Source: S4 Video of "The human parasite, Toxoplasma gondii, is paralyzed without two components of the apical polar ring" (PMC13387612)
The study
The authors look for protein components of the apical polar ring, an annulus at the front end of the parasite Toxoplasma gondii into which the minus ends of the cortical microtubules are embedded. They knock out components singly or in pairs and test what the parasites can still do.

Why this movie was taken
It shows parasites lacking two ring components, KinesinA and APR9 (label "kinAapr9 DKO"), inside a host cell (cultures are human foreskin fibroblasts). Companion movies show wild-type and Δapr2 parasites. The parasites transiently express actin-Cb-mE, an mEmerald-tagged actin nanobody that preferentially associates with F-actin. They are treated with 5 µM A23187, a calcium ionophore used to induce egress; the exact moment of addition relative to the clock is not stated. Left: actin-Cb-mE fluorescence in grey. Right: the same fluorescence in green over the DIC transmitted-light image. The clock is min:s and runs from 00:00 to 06:29 over 119 frames (about 3.3 s apart if evenly spaced). No scale is given.

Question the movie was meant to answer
How is the actin reporter distributed within the parasites over time under ionophore treatment, and what do the parasites and host cell do?

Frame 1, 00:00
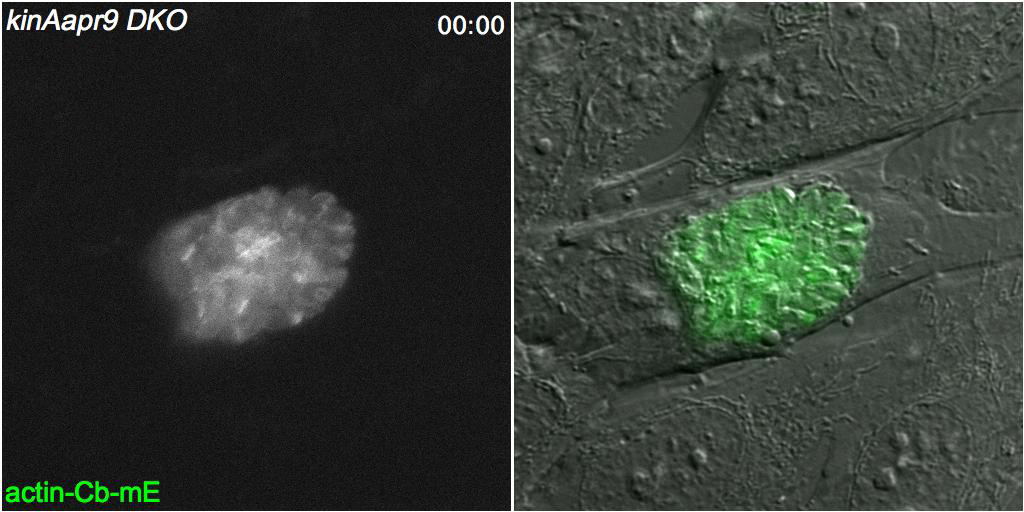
The Toxoplasma tachyzoites are still packed inside one large parasitophorous vacuole in a fibroblast. Many elongated cells lie tightly together, with those at one margin arranged like petals. The host cell's outline is intact, and nothing suggests that egress has begun.

In parasites generally, a calcium rise triggers microneme secretion, which helps break down the vacuole and host membranes, and it activates the actomyosin motor under the plasma membrane. The formin FRM1 nucleates F-actin at the conoid, and myosins carry it rearward, driving gliding; actin then often builds up at the basal end. The apical polar ring sits at this front end, anchoring the cortical microtubules. The ionophore therefore tests whether parasites lacking KinesinA and APR9 can still redistribute actin and leave.

Here actin-Cb-mE fills the parasites diffusely, with brighter patches and short streaks, the strongest near the vacuole's centre. These could be F-actin linking siblings through the residual body, as known from other work, or reporter-rich regions within parasites. Overlapping layers and varying expression could also brighten them. No consistent accumulation at one pole is evident, and apical and basal ends cannot be assigned securely. Because the time of A23187 addition is unknown, this is an early state, not necessarily an untreated baseline.

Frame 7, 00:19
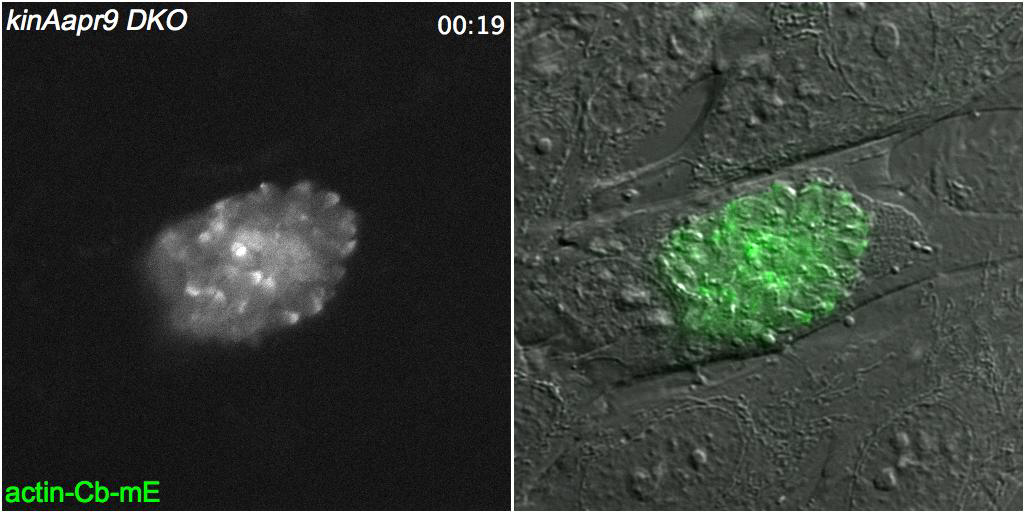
The double-mutant parasites are redistributing actin-Cb-mE toward one end of the cell, which suggests a calcium response has begun. From about 00:06 the streaks and diffuse signal give way to compact spots and caps, distinct across much of the vacuole by 00:13–00:19. In the petal-like parasites the caps lie at the outward-facing ends; other spots sit among the central cells. In regular rosettes outward ends are apical, where FRM1 nucleates F-actin, and the centre is where basal ends meet. Wild-type parasites accumulate this reporter basally under A23187 (PMC9436145), and in the wild-type companion movie the first bright foci form at the rosette centre. The outward caps therefore look atypical, but large vacuoles are often disordered, so their pole is unresolved. Reporter brightness alone cannot separate new polymerization from transport of existing filaments.

The host is also changing: a smooth lobe of its cytoplasm beyond the petal-like end turns coarsely granular behind a sharper border between about 00:13 and 00:19, and nearby rod-like organelles, perhaps mitochondria, become rounder. The faint nuclear outline lies at the opposite end of the vacuole. Permeabilization by parasite secretions, or ionophore acting directly on the host, could explain this. No parasite has left; actin relocalization precedes visible dispersal.

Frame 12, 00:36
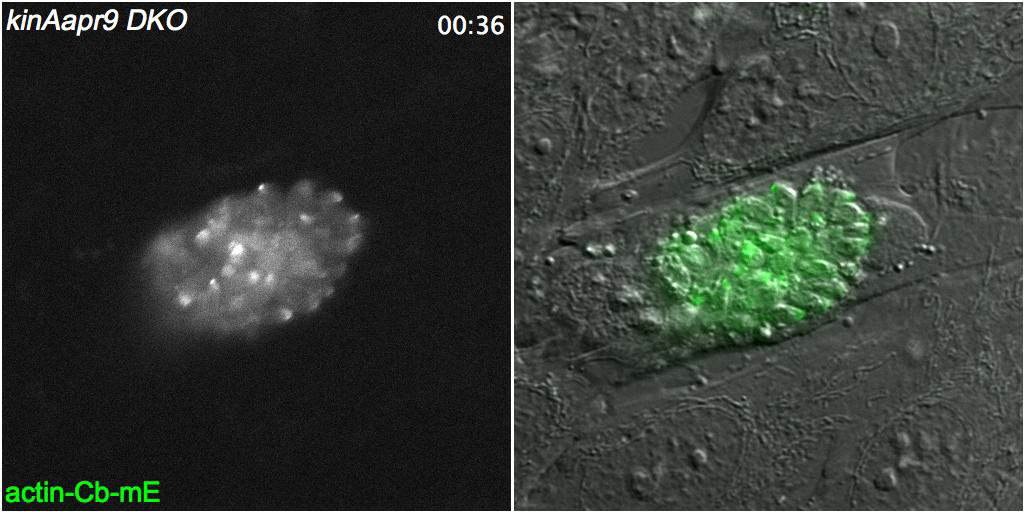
The double-mutant parasites are concentrating actin-Cb-mE further at single ends, but this has not yet become directed movement. The broader caps at the petal-like margin shrink to compact tips, most clearly from 00:29 to 00:36, and bright foci persist deeper in the vacuole. Polarity is therefore sustained rather than a passing flicker. The foci hold nearly the same positions, with no steady apical-to-basal sweep; if the outward ends are apical, F-actin may be forming or being retained there faster than it is carried rearward.

The packed group itself gives way at its nuclear-side corner: reporter signal there falls by about a third between 00:19 and 00:36, and the parasites bordering it shift. They are probably pushed inward or out of the focal plane as the vacuole or host relaxes, though rupture cannot be seen directly. Elsewhere the parasites become more sharply outlined and the margin more scalloped. The host keeps deteriorating: the granular texture of the lobe beyond the petal-like end fades, and round vesicles enlarge around the vacuole by 00:29. Permeabilization and swelling would fit, with parasite lytic secretion and direct ionophore injury both still possible. No parasite has left.

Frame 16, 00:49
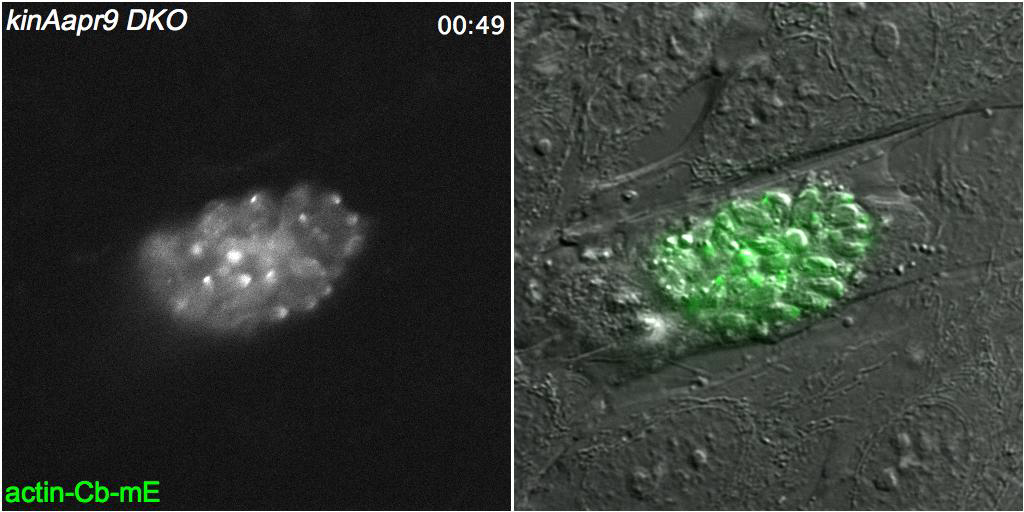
The double-mutant parasites are holding actin-Cb-mE at single ends without yet turning that polarity into motility. Compact foci persist at the petal-like margin and deeper in the vacuole, with no parasite gliding away and no steady sweep of signal along a cell. A few foci shift inward along one flank, but the neighbouring parasites move with them, so this is displacement of the packed group rather than actin transport. One peripheral focus fades, which could be filament turnover or the parasite tilting out of focus.

The parasites separate more clearly from one another, and a rounded body stands out among them from about 00:42. It may be a parasite seen end-on, a swollen cell or a residual body. At the nuclear-side corner, reporter signal settles at about half its starting level, and a strongly refractile patch occupies the vacated gap by 00:42 and persists. A faint reporter haze has meanwhile spread over the neighbouring host, including its nuclear region. The patch could be a local host swelling or bleb, and the haze leaked reporter, but parasites displaced above or below focus could produce both. Host damage is thus advancing ahead of any visible exit.

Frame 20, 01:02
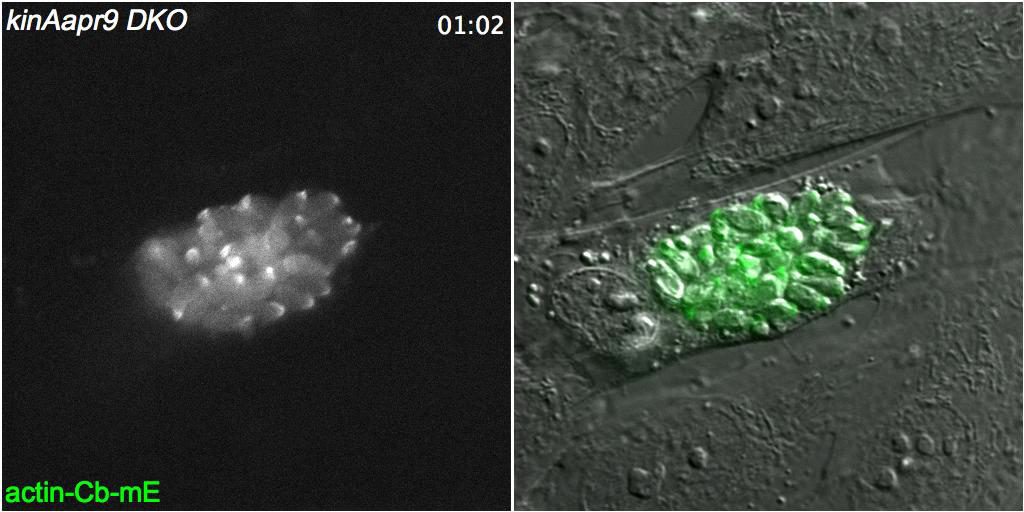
The double-mutant parasites are still holding actin-Cb-mE at single ends, and the polarity now proves to be shared by most of the vacuole. Compact tips and short caps mark the outward-facing ends of parasites around much of the margin, while bright foci remain among the central cells. Many of the peripheral tips appear abruptly at 00:59, and the whole field, including neighbouring host cells, sharpens differently by 01:02, so a focus change probably reveals existing accumulations rather than a burst of polymerization. The repeated outward placement is compatible with apical F-actin, but no conoid is resolved to confirm it.

The parasites keep their neighbours and positions; none glides away, so actin polarization still has not become productive motility. In the host, the rounded outline beside the vacuole, probably the nucleus, is clearer, and vesicles surround both it and the vacuole. The refractile patch I called a bleb or swelling now resolves as a rounded, ringed body at the edge of that outline, whose identity is uncertain.

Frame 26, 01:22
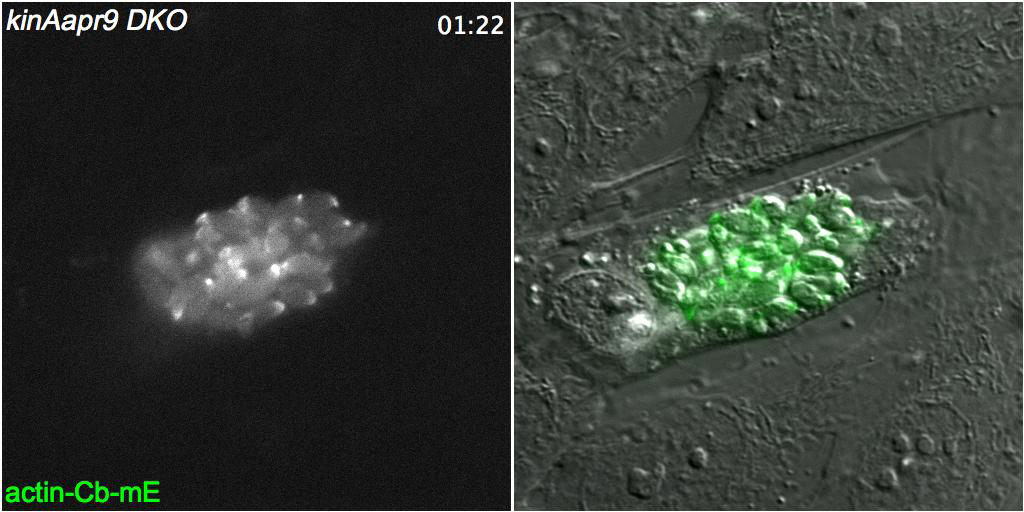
The double-mutant parasites remain polarized but stalled: actin-Cb-mE stays in compact tips at the outward-facing ends of many peripheral cells, and none of these cells glides out of the vacuole. The lasting tips at the flanks argue against a steady rearward sweep of the reporter there, although continued assembly could hide filament flux. Foci among the central parasites are less stable. One near the vacuole's nuclear side fades while others sharpen, and the cells around them shift slightly. Filament turnover, small parasite movements or tilting through focus could each explain this, so it is weak evidence for motor activity.

The parasites are packing less tightly, with clearer gaps between the petal-like cells on one flank, as if the vacuole's constraint were easing; membrane rupture is still not visible. In the host, the refractile body beside the probable nucleus becomes a brighter, diffuse patch by 01:12, then looks more compact at 01:22. Reporter signal there does not rise above the faint haze already lying over this part of the host, so local host swelling or blebbing is likely, though a parasite out of focus cannot be excluded.

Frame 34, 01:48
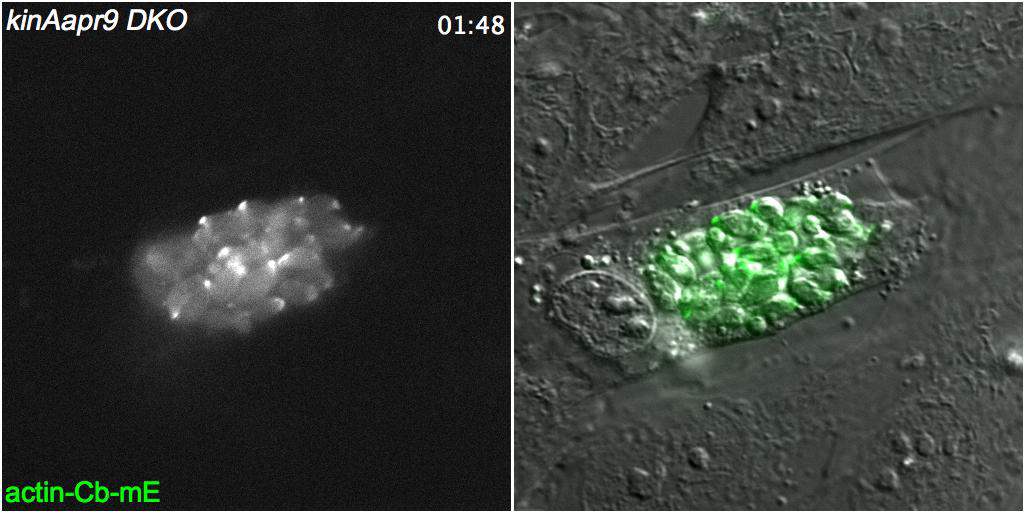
The double-mutant parasites keep their actin polarized, and a few now shift visibly within the vacuole. The same outward-facing tips hold actin-Cb-mE along the flank and at the vacuole's corners, with no rearward sweep. From about 01:38 to 01:48, with focus steady, two elongated petal-like parasites at the far end change orientation against each other. A focus at the centre-facing end of one of them lengthens into a short streak as it moves. This could be filaments spreading along that cell or neighbouring foci aligning. The movement may be a weak, brief motor effort or a push from a relaxing vacuole; none glides away.

The host's nuclear envelope becomes a crisp ring around clumped contents, consistent with a swelling, dying cell, although a focus step at 01:28 contributes. The refractile patch now lies between nucleus and vacuole and breaks into small granules. A hazy bulge appears at the adjacent host edge by 01:48, and the reporter haze there nearly doubles, so the bulge is either a bleb carrying leaked reporter or a parasite pushing outward, out of focus. The ringed body I placed at the nuclear edge now looks intranuclear, perhaps a nucleolus, separate from this patch.

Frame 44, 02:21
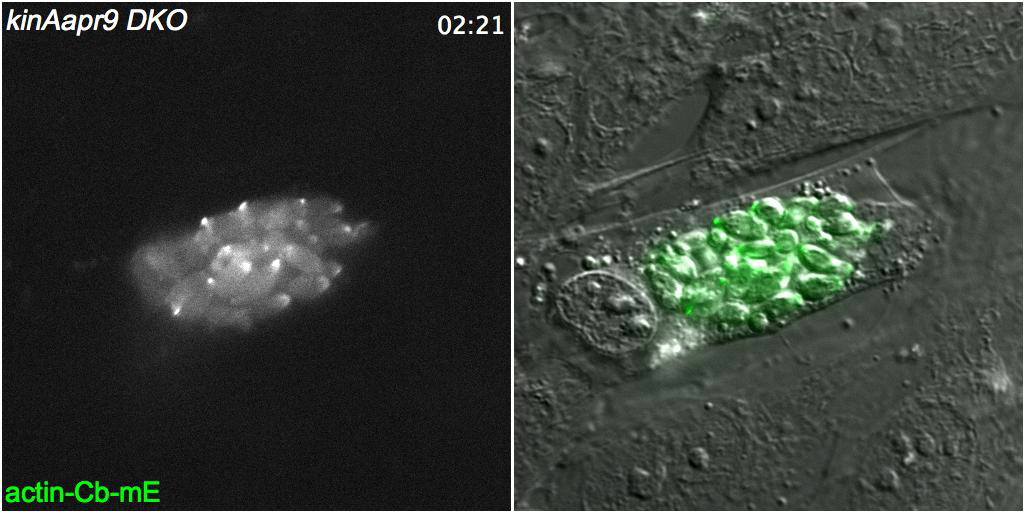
An elongated body now protrudes from the host beside the gap between nucleus and vacuole, and it swings about its base rather than gliding away. It lengthens outward from 01:55 to 02:05, turns by roughly 60° toward the nucleus by 02:09, leaves only a faint shadow at 02:12 and is gone by 02:15. An out-of-focus glow of actin-Cb-mE lengthens and swings with it, up to about three times the haze at 01:22. A partly emerged parasite, held at its base and writhing above or below the focal plane, explains this best; a floppy bleb filled with leaked reporter remains possible. It is lost from view where it stood, so complete exit is not shown. The granular patch left behind is probably damaged host cytoplasm.

Inside the vacuole the far-end petal-like parasites finish reorienting by 01:55. One now lies tilted with its tip outward, and the central streak is gone, so aligned foci explain it better than filaments spreading along one cell. They then stop. The other outward-facing tips keep their actin-Cb-mE with no rearward sweep. Short movements are thus possible without KinesinA and APR9, but not collective exit.

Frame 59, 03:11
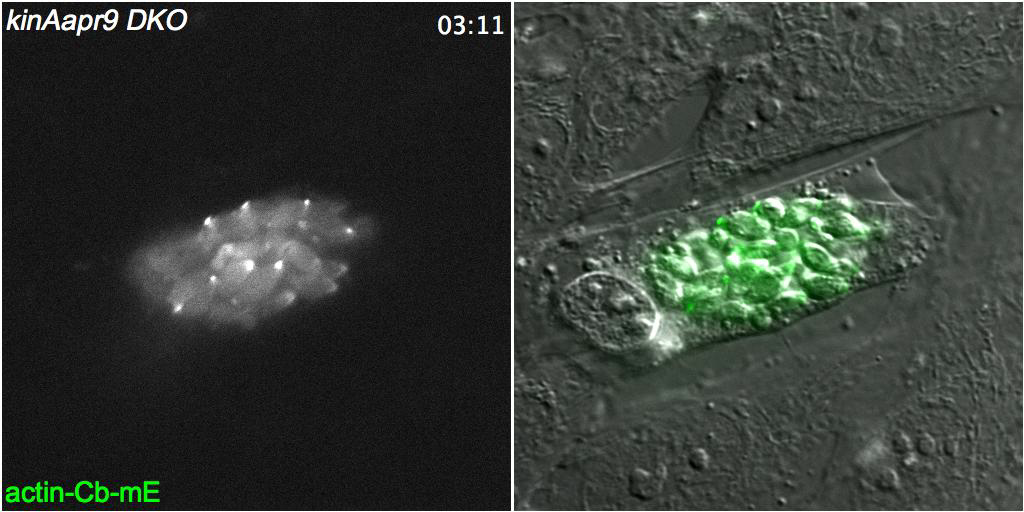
The double-mutant parasites remain polarized, and apart from small shifts they stay put, fifty seconds further on. Actin-Cb-mE still marks the same outward-facing tips along one flank and at the vacuole's nuclear-side corner, and the main central foci hold. The response is not uniform: a tip at the far end brightens around 02:54–03:04, while two on the other flank weaken. One of these belongs to the petal-like group that reoriented earlier, and its tip shifts again at about 03:01, so tilting is likely there; filament turnover or slow focus drift could explain the rest. No signal travels along a cell body, so these parasites probably sustain actin at one pole without generating enough force to leave. The assembly-versus-retention question stays open.

At the host edge beside the nucleus, the protruding body reappears briefly at 02:28, pointing in a new direction, and the actin-Cb-mE glow rises with it, which again favours a tethered parasite or a reporter-filled bleb. The hazy swelling at 02:38 and the compact brightening at 03:04 bring no rise in reporter, so the damaged host cytoplasm also changes on its own. The nuclear border facing this region becomes strongly refractile from 02:54, consistent with continuing host injury.

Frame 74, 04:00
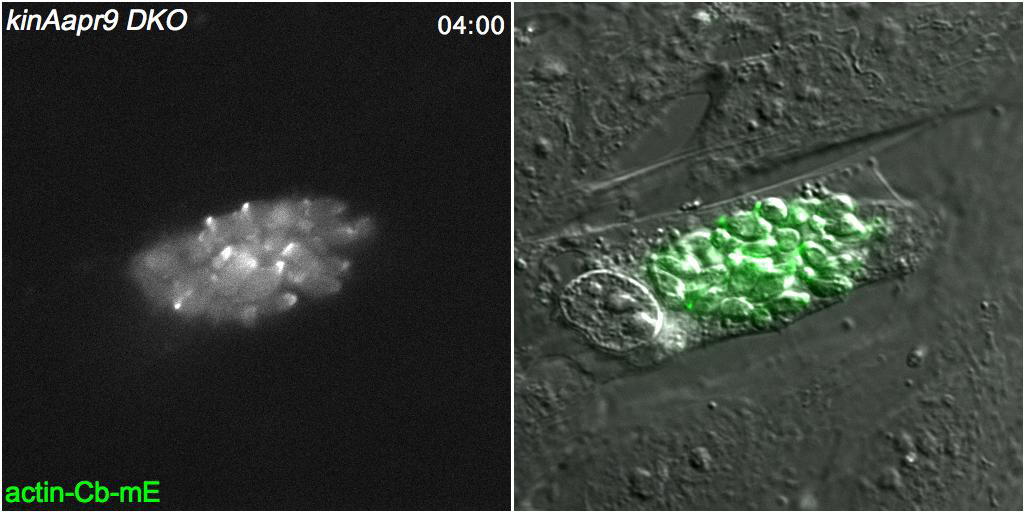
The double-mutant parasites are still stalled: they keep actin-Cb-mE polarized but remain beside the same neighbours, and none glides out. The paired tips along the outer flank and the tip at the nuclear-side corner persist, so at least these cells can hold the reporter at one end for minutes without a visible rearward sweep. A motor that is weakly engaged, or poorly coupled to adhesion, could leave them in this state, but the movie does not separate these possibilities.

Between 03:18 and 03:27, two tips toward the far end dim, while short streaks appear centrally and a cap sharpens on the opposite flank. Neighbouring host cells blur at the same moment, so a focus shift probably exposes different parasite ends. The far-end brightening I noted earlier is therefore poor evidence for filament turnover.

In the host, the refractile patch beside the nucleus condenses into bright granules by 03:27, then becomes diffuse again by 04:00. Damaged cytoplasm is probably still remodelling there, without evident parasite passage.

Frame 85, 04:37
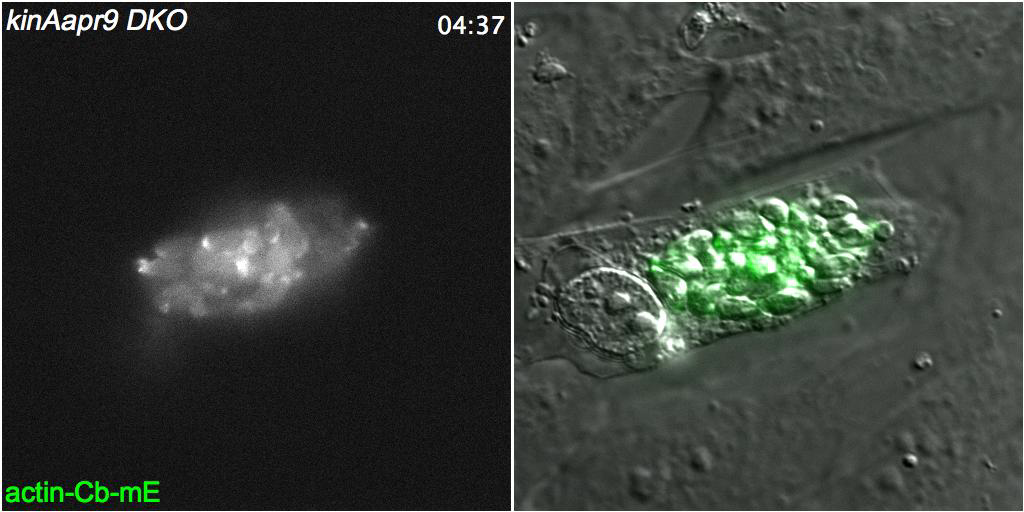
The double-mutant parasites are still polarized and still in place, and actin-Cb-mE is concentrated at single ends at several depths of the vacuole. Flank tips that had lasted for minutes disappear by 04:37, while tips at the nuclear-facing end and the opposite end, along with brighter central foci, come into view. The focal plane changes repeatedly here, so these are probably different parasites' poles being sampled, not F-actin moving between ends. The same parasite outlines recur beside the same neighbours throughout, so at most they tilt slightly; there is no sign of gliding that would pull the group apart. Intact polarity with stalled exit therefore remains the best reading.

In the host, the refractile patch beside the nucleus repeatedly condenses and spreads, and vesicles persist around the vacuole, in keeping with continuing damage. A faint, diffuse actin-Cb-mE glow beyond the vacuole near this patch is more noticeable at 04:37. Leaked reporter or an out-of-focus parasite could produce it, but defocused vacuole light could too, so it is not evidence of exit.

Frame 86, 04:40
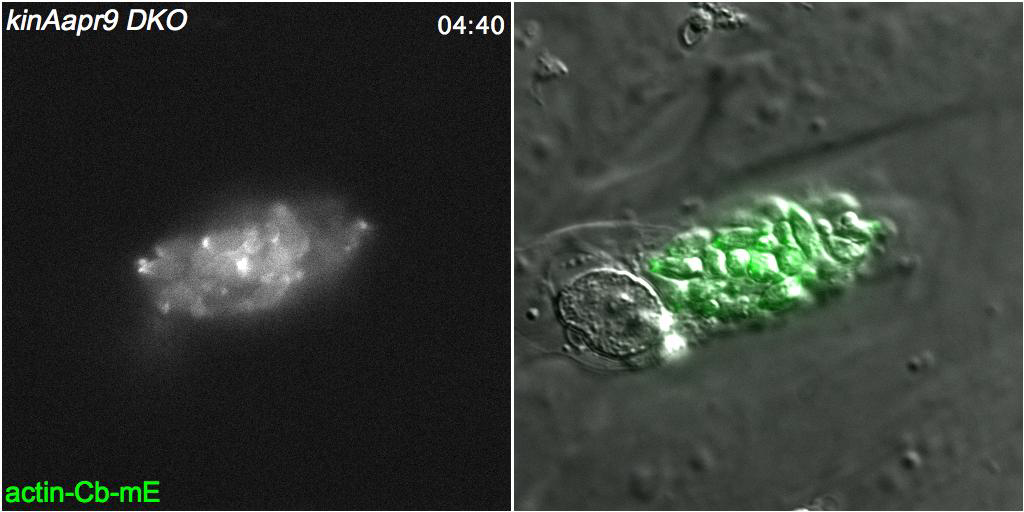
The double-mutant parasites did not measurably change their actin over these three seconds. The actin-Cb-mE foci at the nuclear-facing end, the opposite end and the centre keep the same positions and brightness, and no parasite leaves. The parasites look rearranged in transmitted light, but the host edges and neighbouring cells blur at the same moment, so a focus shift is showing a different layer of the vacuole. Because the reporter pattern did not shift with it, the two channels were probably not at the same focus in one of these frames, and matching foci to parasite outlines needs caution.

In this layer, the nuclear-facing focus falls on the narrow end of an elongated parasite. That does not identify the pole: in the wild-type companion movie, parasites leaving with their reporter at the centre-facing, basal end are often just as narrow there. Only the outward placement favours apical F-actin, and no conoid is resolved. The refractile host patch beside the nucleus looks brighter and more compact, which the focus shift could also explain.

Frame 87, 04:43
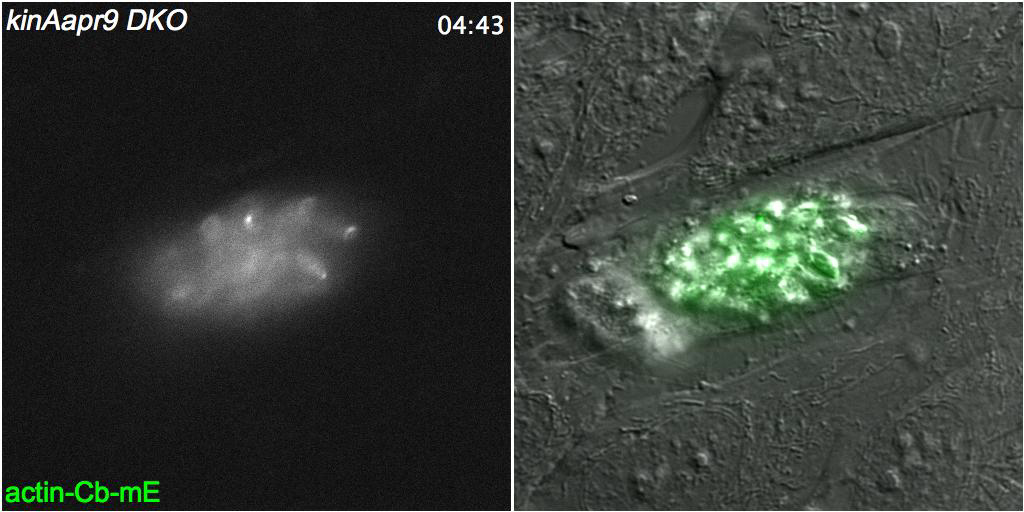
The double-mutant parasites show no egress here. The focus has dropped to the basal side of the culture, where the spread neighbouring fibroblasts and their fibres become sharp, so the new actin-Cb-mE pattern samples other parasites, not three seconds of redistribution. The loss of the nuclear-facing and central foci is therefore not evidence of filament disassembly.

This layer adds that polarity extends through the vacuole's depth. A few compact tips stand out against diffuse out-of-focus signal, and near the far end one spindle-shaped parasite carries its focus at the narrow, outward-facing end, with a faint streak trailing back along the body. The outward position fits apical F-actin, but a narrow end does not identify the pole. The streak could be filaments extending along the cell or just cytoplasmic reporter in a tilted cell, and one frame cannot show flux.

No parasites lie on the substrate around the host in this layer, which fits stalled exit but says nothing about cells higher up. The neighbouring fibroblasts remain spread, so severe damage is not obvious throughout the culture, although this does not exclude ionophore injury to the infected cell.

